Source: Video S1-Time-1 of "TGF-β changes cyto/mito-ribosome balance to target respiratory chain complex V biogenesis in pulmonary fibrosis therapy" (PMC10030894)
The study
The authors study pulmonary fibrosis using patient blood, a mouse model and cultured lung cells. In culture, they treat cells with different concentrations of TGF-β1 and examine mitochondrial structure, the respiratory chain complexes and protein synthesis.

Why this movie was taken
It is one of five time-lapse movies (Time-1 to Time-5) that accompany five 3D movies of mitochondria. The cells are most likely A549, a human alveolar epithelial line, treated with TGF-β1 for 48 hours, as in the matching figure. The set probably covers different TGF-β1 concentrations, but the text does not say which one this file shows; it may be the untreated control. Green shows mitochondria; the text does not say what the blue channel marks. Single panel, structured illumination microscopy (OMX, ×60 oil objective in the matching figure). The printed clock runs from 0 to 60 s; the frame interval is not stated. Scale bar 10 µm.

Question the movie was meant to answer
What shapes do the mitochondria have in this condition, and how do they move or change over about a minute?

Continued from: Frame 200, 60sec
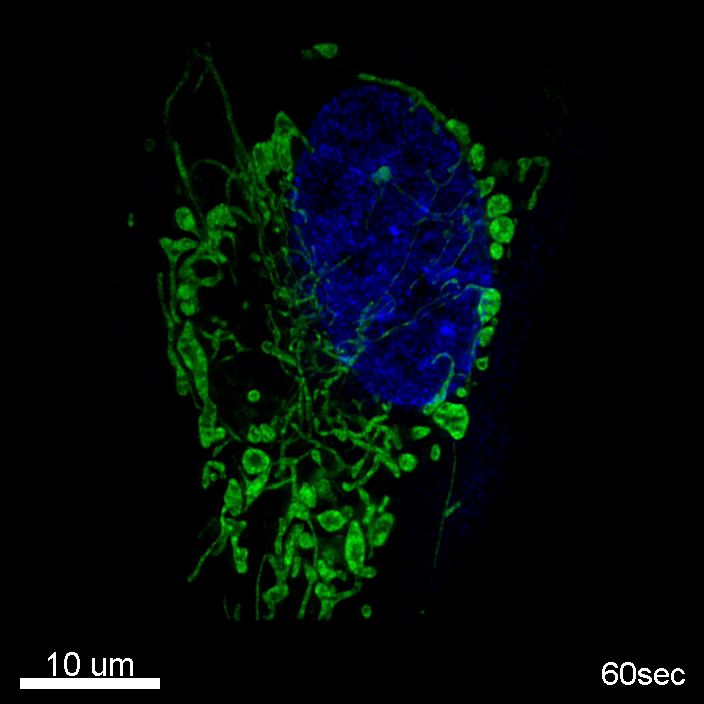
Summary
Mitochondria in this probable A549 cell form a mixed population that remodels mainly through its thin parts. Fine, branched tubules run beside and across the nucleus, while swollen sacs, many 1 to 2 µm wide, line its far edge and fill the flanks. The sacs mostly keep their size and place.

The longest journey is on the lower flank. Between 0 and 30 s a small mitochondrion moves about 10 µm outward (mean about 0.3 µm/s, fastest between 4 and 12 s), passing a stationary thread, and then stalls. From 30 s the thread itself grows about 2 µm toward it, its swellings sliding outward, until both lie close together at about 38 to 46 s. At 48 s the thread lets go and recoils. Over the upper nucleus, a fine tubule shrinks until 26 s, grows about 3.6 µm by 40 s, meets another tubule and parts from it by 48 s. Several links in the thin network separate between 18 and 30 s. Motors pulling along microtubules probably drive these movements. Two sacs below the nucleus change shape: a squarish one rounds between 20 and 30 s, and a pear-shaped one loses most of its stalk by 32 s and is lemon-shaped by 58 s. No fission or fusion is proven.

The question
The movie answers partly. In this cell the shapes are clear: thin branched tubules coexist with rounded or lobed sacs, some joined to tubules, and both forms are present at 0 s and 60 s. The network is therefore neither uniformly tubular nor simply fragmented. The movement is also clear: tubules grow, retract and flex, and one small mitochondrion travels far, while most sacs stay put. Whether connections truly change is not settled, because overlap and focus can mimic fusion or fission. The movie cannot say whether TGF-β1 caused the swelling. The companion cells differ: the one in Time-2 has mostly slender tubules, while the one in Time-3 has many swollen bodies too, but no dose is marked on any of them.

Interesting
First, thin tubules make temporary contacts. Two tips over the nucleus meet at about 38 to 40 s and part by 48 s, and the flank thread reaches the stalled mitochondrion and lets go at 48 s. The growth and separation are fairly certain; whether membranes fused is not. Photoactivating a matrix marker in one partner would show whether contents mix. The same test would suit two stacked mitochondria on the upper far nuclear edge that look like one oval body from about 34 to 36 s until the end.

Second, several structures on the flank thread recoil together at 48 s, and its swellings smooth out. Released tension is a likely cause, with moderate confidence. Labelled microtubules, kinesin-1 knockdown and volumetric imaging could test it.

Third, swelling is local: the finest tubules lie over and beside the nucleus, while sacs sit at its far edge and on the flanks. The stalk of one sac thins as the sac becomes rounder, so sacs may form or round up when a tubule pulls away. Sacs may also differ in membrane potential or cristae structure. The pattern is fairly clear in this one cell, but its cause is unknown. A potential dye, electron microscopy, lower light doses and matched untreated cells would test this.

